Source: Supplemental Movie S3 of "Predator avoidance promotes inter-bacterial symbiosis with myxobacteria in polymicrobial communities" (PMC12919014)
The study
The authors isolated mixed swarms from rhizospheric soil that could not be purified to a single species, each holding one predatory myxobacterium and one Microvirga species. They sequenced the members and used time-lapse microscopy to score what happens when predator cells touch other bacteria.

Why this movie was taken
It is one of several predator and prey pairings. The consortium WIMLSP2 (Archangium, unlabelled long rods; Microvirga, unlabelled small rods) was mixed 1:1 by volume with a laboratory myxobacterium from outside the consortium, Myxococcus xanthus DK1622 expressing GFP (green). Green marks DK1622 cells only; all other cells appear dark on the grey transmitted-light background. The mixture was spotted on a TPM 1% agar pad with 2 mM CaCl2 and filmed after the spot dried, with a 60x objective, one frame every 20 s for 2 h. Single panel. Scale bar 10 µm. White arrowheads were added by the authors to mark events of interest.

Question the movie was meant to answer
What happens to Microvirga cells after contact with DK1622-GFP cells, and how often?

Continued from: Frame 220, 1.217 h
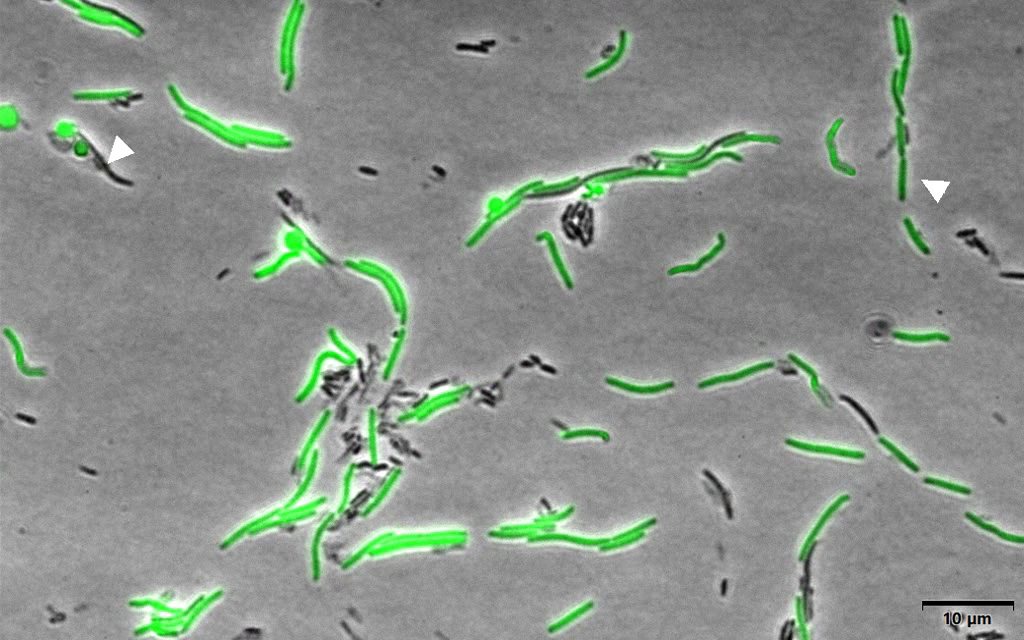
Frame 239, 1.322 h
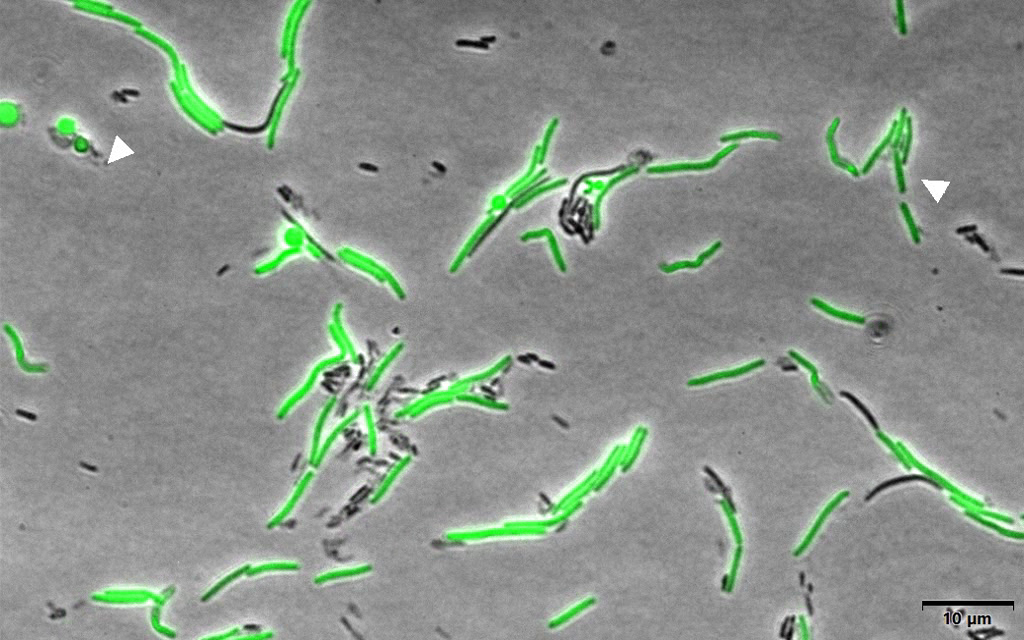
Archangium is back on its partners and on damaged DK1622. The central strand breaks apart by 1.250 h, and by 1.267 h one long unlabelled rod curls over the Microvirga cluster, partly enclosing the irregular GFP-bright body and then an adjoining DK1622 rod. As in the earlier pocket, this may prolong contact or hold leaking nutrients, but the body keeps its GFP, so lysis is unproven.

Elsewhere Archangium passes without visible killing. The rod at the left arrowhead slides past the swollen cells and the field-edge sphere and is gone by 1.289 h; all stay bright. Another glides between two DK1622 rafts, and one toward the lower right swaps one DK1622 for another, leaving rods intact. Injury therefore seems rare per contact, or delayed.

Microvirga still tolerates DK1622. One DK1622 cell moves along a Microvirga row beside the old group for about three minutes, then leaves it dark, as is the released pair near the left arrowhead. A lone cell, released by 1.250 h, looks greyer, but its history is unclear.

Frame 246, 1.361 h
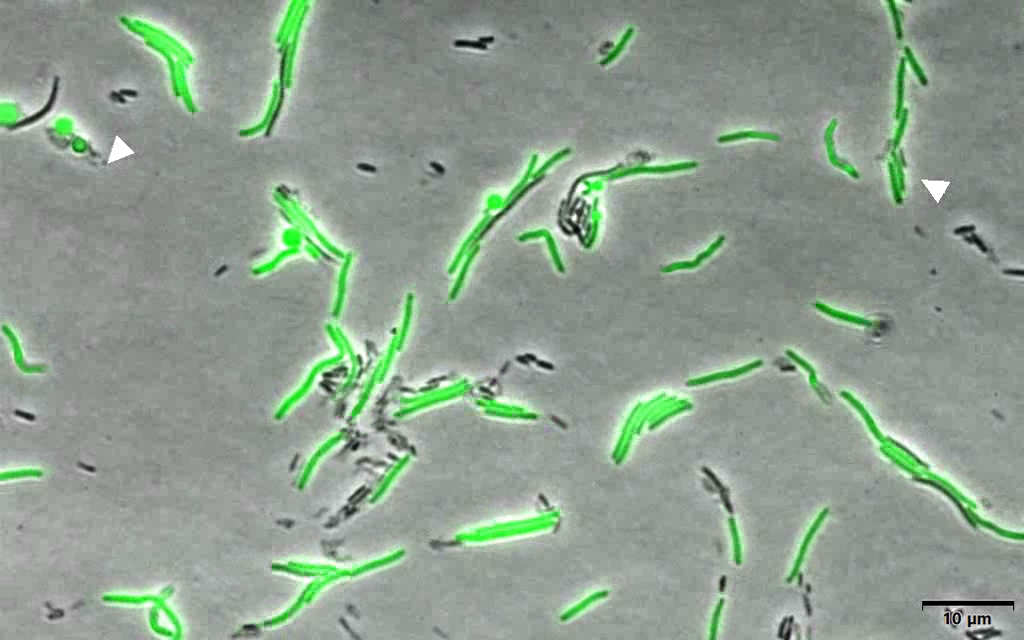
DK1622 kills and is injured within the same minutes. Below the old group, two curved Microvirga that had stayed dense for over an hour turn grey between about 1.32 and 1.33 h, after a DK1622 rod had lain across their junction for some five minutes and just as it withdraws. Neighbouring Microvirga keep their density, so this is probable lysis rather than a change of focus.

Beside the central cluster, a DK1622 rod lying along the Microvirga develops a round, GFP-bright bulge on its flank between 1.350 and 1.356 h, in a single 20 s frame, while the rest of the rod stays straight. A local hole in the wall, with membrane and cytoplasm ballooning through it, would do this. Archangium is curled over the same cluster and the older irregular GFP-bright body, which has not emptied, but it lies on the far side, so its part in the new bulge is uncertain.

Elsewhere DK1622 joins and separates: the long lower raft shears apart by 1.356 h, and near the top a cell reaches an isolated rounded dark body, possibly Microvirga, by 1.344 h. A strand touches the lone greyish cell for about a minute without changing it. A long rod, probably Archangium, returns to the field-edge sphere near the left arrowhead; all the older swollen cells keep their GFP.

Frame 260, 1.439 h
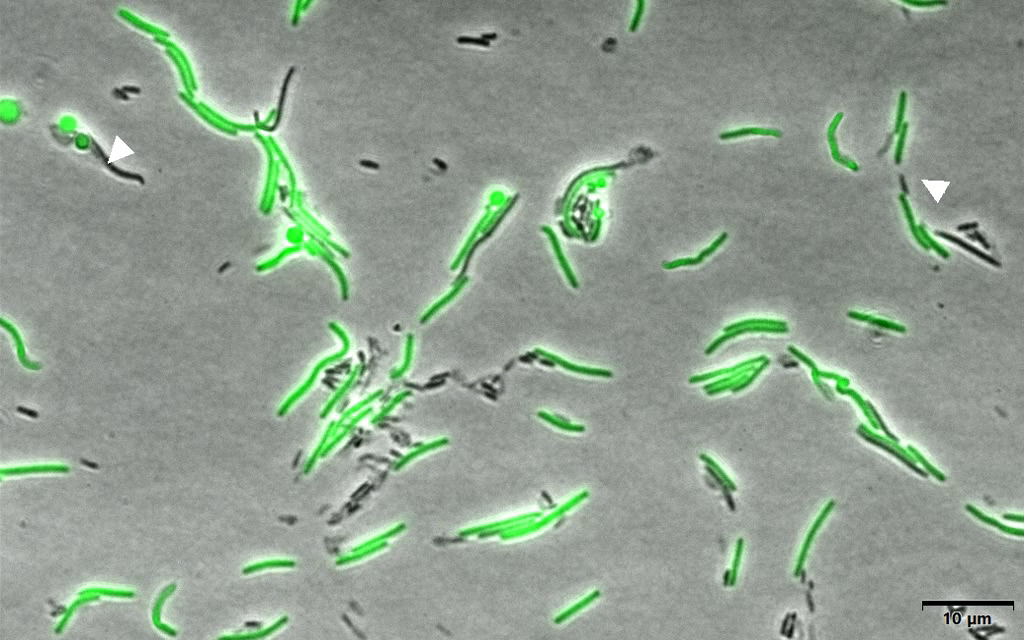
Archangium's pocket now draws in another DK1622 cell. The DK1622 rod trailing from the central cluster slides back along Archangium and, from about 1.39 h, bends around the Microvirga. Its own gliding may carry it in as much as any capture by Archangium. GFP stays bright inside, so neither lysis nor leakage is established.

Elsewhere, Archangium again passes without killing. At the left arrowhead it leaves the field-edge sphere, glides along the other swollen cells and moves beyond them by 1.44 h, yet all keep their GFP. In the lower-right strand, where unlabelled rods lie among DK1622, one DK1622 shows a bright bulge that could be early rounding or cell overlap.

Microvirga still resists DK1622. A strand withdraws from the old group's right flank, leaving dark cells; its leading rod slides across the small cluster beyond for about three minutes, and those cells stay dark. Near the right arrowhead, DK1622 meets a probable Archangium that has rejoined Microvirga there, too recently to judge.

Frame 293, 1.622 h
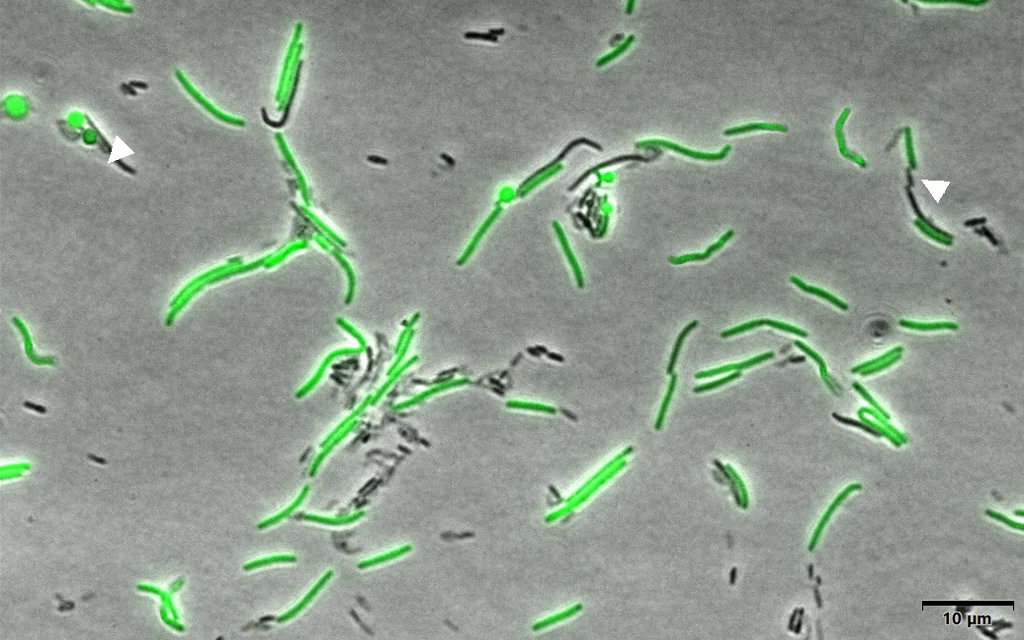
Another swollen DK1622 cell has ruptured. The sphere that formed in the raft above the old group near 1.17 h still holds GFP at 1.50 h. By about 1.53 h its outline is lost and diffuse GFP fills the gap between neighbouring rods; by 1.59 h only grey, granular material remains. This fits envelope failure, with cytoplasm briefly held between siblings, roughly 20 minutes after rounding. A long unlabelled rod, probably Archangium, lies along the adjoining raft close to the sphere, so delayed injury by Archangium is possible; DK1622 siblings also surround it, and sibling damage is not excluded.

Archangium leaves the central cluster by 1.53 h, touches DK1622 beyond, then returns. The opened pocket reveals compact GFP-filled bodies, while a DK1622 rod escapes along Archangium's flank, so enclosure does not ensure lysis. The lower-right bulge does not persist as a sphere, making overlap likelier than early rounding.

Most Microvirga in the central cluster stay dark, but a flank cell uncovered as the DK1622 rod slides out is now a pale outline. DK1622 and Archangium both lay over that flank, so either may have killed it. The dense cells near the right arrowhead persist. DK1622 slides back along the Microvirga row, leaving its outer cells intact; cells nearer the old group look greyer, perhaps from halo.

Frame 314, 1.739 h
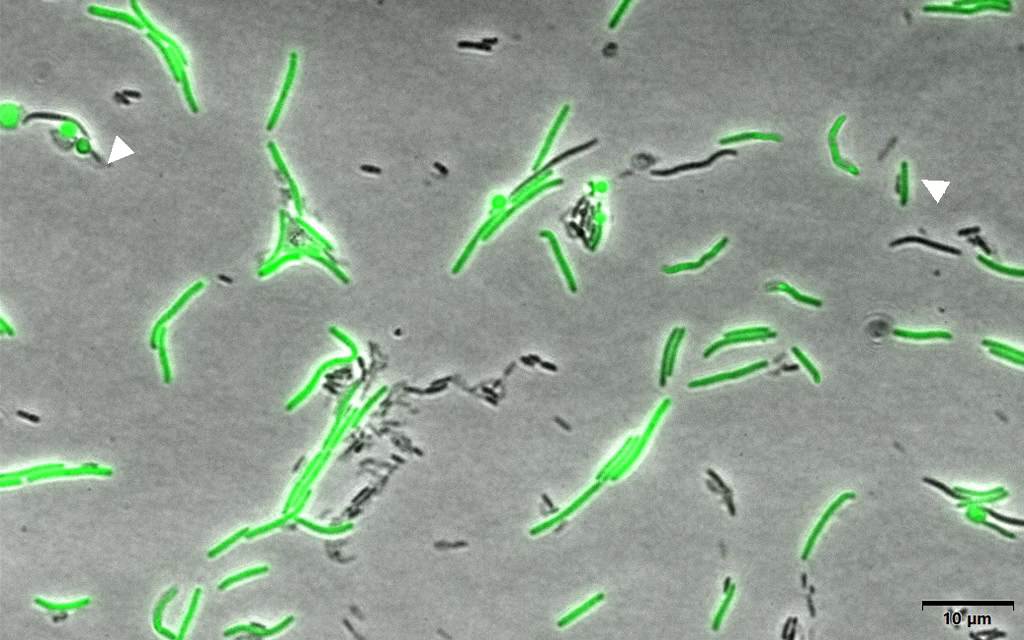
A DK1622 cell toward the lower right suffers a sudden wall failure. It is rod-shaped at 1.639 h, and by 1.644 h, one 20 s frame later, a round GFP-bright bulge stands on its flank, growing to about 2 µm while the rest of the cell remains as a thin tail. No unlabelled rod touches it at that moment. One, probably Archangium, had lain along these DK1622 cells until about two minutes before, and others glide in along the strand from about 1.69 h, after the damage. Delayed injury by Archangium fits, but sibling damage or envelope stress would look the same.

Elsewhere swelling still does not mean quick rupture. At the left arrowhead, a long rod bridges the field-edge sphere and the other swollen cells from about 1.68 h, and all keep their GFP. The central Archangium leaves its partners, whose neighbouring GFP-filled bodies also remain. DK1622 rods close around their ruptured sibling's granular remnant, possibly to feed.

Microvirga shows no new loss. The row beside the old group is dark once DK1622 withdraws, so its recent greyness was probably halo. A single cell released at a raft tip also stays dark.

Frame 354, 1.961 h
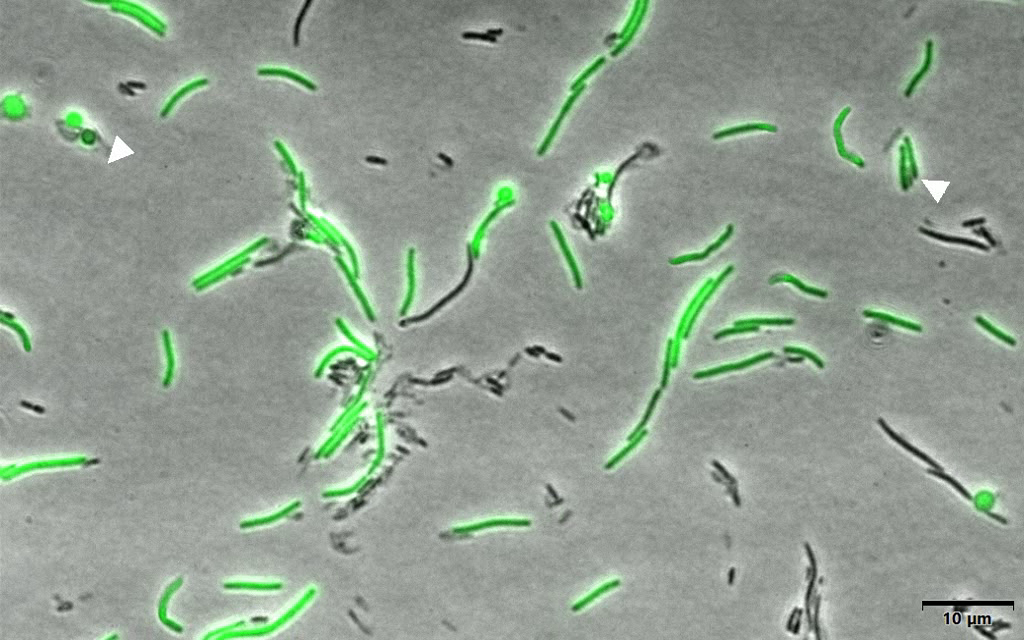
DK1622's new casualty lasts. Toward the lower right, the GFP-filled bulge becomes a smooth sphere by 1.78 h, with long unlabelled rods, probably Archangium, now lying against it. It is still there at 1.96 h as its rod-shaped siblings glide away, which supports wall failure with a sealed membrane rather than overlap. Beside the central cluster, Archangium withdraws, then returns, and by 1.96 h its tip lies along the bulged DK1622 cell, whose rod-shaped part has shortened as the cell gathers into a rounded mass. The ballooned cell and the left-arrowhead spheres keep their GFP, the latter even after their long rod departs by 1.85 h, so swelling and rupture are separate, unevenly timed steps.

As DK1622 shifts off its ruptured sibling's remnant, a grey filament slides among the rods, probably unlabelled Archangium.

No further Microvirga is seen to lyse: DK1622 leaves dark cells near the right arrowhead after several minutes, and a rod gliding along the old group's Microvirga row causes no visible loss of density. Earlier pale remnants stay in place.

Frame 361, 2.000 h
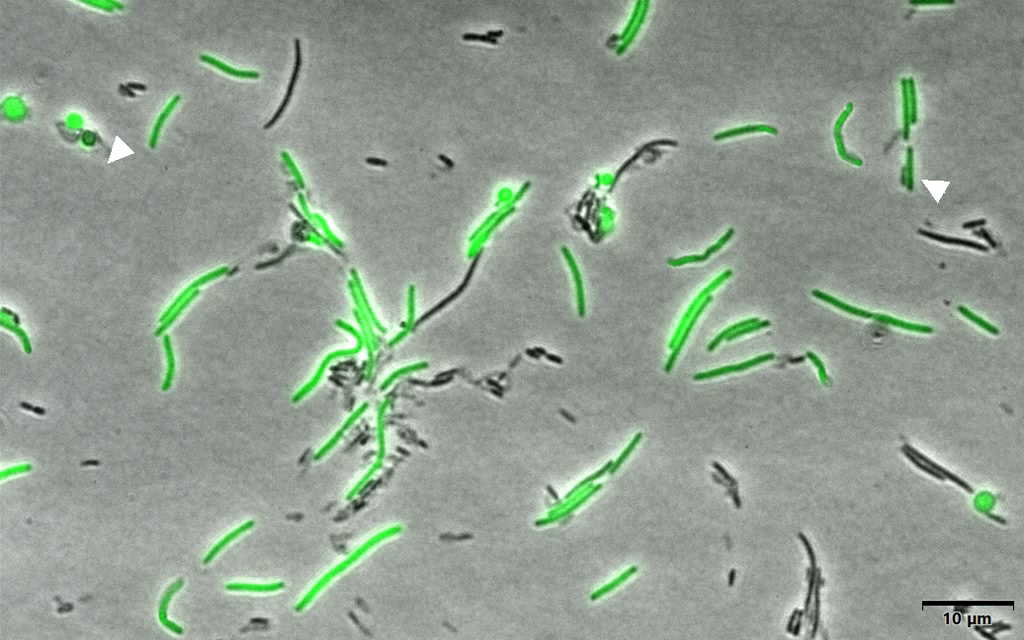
Microvirga ends the movie as both victim and survivor. Dense cells that DK1622 has touched, such as most of the central cluster and the survivor of the once-isolated pair, lie within the same field as grey outlines left by earlier lyses, including two cells at the right arrowhead and the curved pair below the old group. As DK1622 rods glide off, they leave behind cells carried at their tips: one near the left edge is dark and sharply outlined, while two near the old group are greyer, with unclear histories. A shearing strand reaches another Microvirga cluster by about 1.99 h, too late to judge. DK1622 therefore kills Microvirga, but not at every touch, and the wait varies widely.

DK1622 suffers no clear new rupture. Archangium near the top meets a DK1622 rod for about a minute, and both leave as rods. The central Archangium stretches away but still touches the GFP-bright cells, one of which now has an irregular, blurred outline and could be starting to leak. The older swollen cells keep their GFP, including the lower-right sphere, where the unlabelled rods fold side by side. Archangium may injure some DK1622 cells, with bursting delayed or never seen, so DK1622 is predator and casualty at once.

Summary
*M. xanthus* DK1622 lyses Microvirga by contact, while some DK1622 cells swell and burst themselves. From 0 h to about 1 h, DK1622's large group breaks into strands and rafts that keep making and leaving contacts. Microvirga touching DK1622 turn from dense to grey outlines in place, usually within a minute or two: at the right arrowhead (0.056–0.067 h and 0.48–0.52 h), the left arrowhead (0.10–0.13 h), an isolated pair (0.34–0.36 h), a row beside the old group (0.48–0.50 h) and a curved pair below it (1.32–1.33 h). Others pale more slowly or while covered, as along the lower raft (by 0.57 h).

DK1622 cells swell into GFP-filled spheres, near 0.2–0.4, 0.6, 1.17–1.18, 1.36 and 1.64 h, some within one 20 s frame. This fits local wall failure with the membrane still sealed. Three rupture, at about 0.67, 0.80 and 1.52–1.59 h; others keep their GFP to 2 h. Long unlabelled rods, probably Archangium, are often close, but many DK1622 touched by them leave as rods.

Archangium repeatedly leaves and returns to its central Microvirga cluster, curling over it and nearby DK1622. The cluster mostly persists, with at least one flank cell pale by 1.55 h.

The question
Microvirga can be lysed after contact with DK1622, but not at every touch. At least seven Microvirga are seen to lose density in place, including those at both arrowheads, and several more pale without a sharp moment. For the one kill with a known contact start, the wait is about eight or nine minutes of intermittent touching; other cells last from minutes to more than an hour. Survivors are also common: the second cell of the isolated pair, two cells that spent about 25 minutes against a raft, the third right-arrowhead cell for over an hour, and the central cluster after six minutes of DK1622 contact. The isolated, untouched Microvirga that can be followed stay dark.

The frequency cannot be given as a fraction. Many contacts began before filming, the dense group hides cells, and Archangium touches some of the same Microvirga, notably at the left arrowhead and the right-hand cluster. For comparison, about 26% of wild-type *M. xanthus* contacts lysed *E. coli* in other work (PMC8460266).

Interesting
1. Killing is abrupt but its delay is variable, even between Microvirga lying side by side on one predator. Assembly of the killing machine, the exact contact site or prey state could set the wait. Fairly sure of the pattern, unsure of the cause. Test: film DK1622 with labelled Kil proteins and Microvirga expressing a cytoplasmic marker, and compare Kil mutants.

2. Damage between predators looks one-sided: DK1622 swells, while no long unlabelled rod visibly does. Archangium may injure DK1622, but two bulges formed without an Archangium touching at that moment, and the authors' film of DK1622 with *E. coli* and no Archangium has persistent spheres and at least one new one. This film has at least six new ones among fewer DK1622 cells, which hints that Archangium adds to a background rate. Low to moderate confidence. Test: count spheres per DK1622 cell in DK1622 alone and with each partner separately, using labelled Archangium.

3. Swelling and bursting are separate steps. One sphere lasted about 20 minutes, whereas others kept GFP for over an hour. Fairly sure of the timing, unsure of the mechanism. Test: a fluorescent wall label, propidium iodide and osmotic support.

4. Archangium returns to Microvirga and bends around them with DK1622. This need not be protection, since the authors mark lysis of Microvirga by Archangium in their consortium-only film. Partner recognition, shared feeding or simple adhesion are all possible. Low confidence. Test: compare return rates to Microvirga, other bacteria and inert beads.

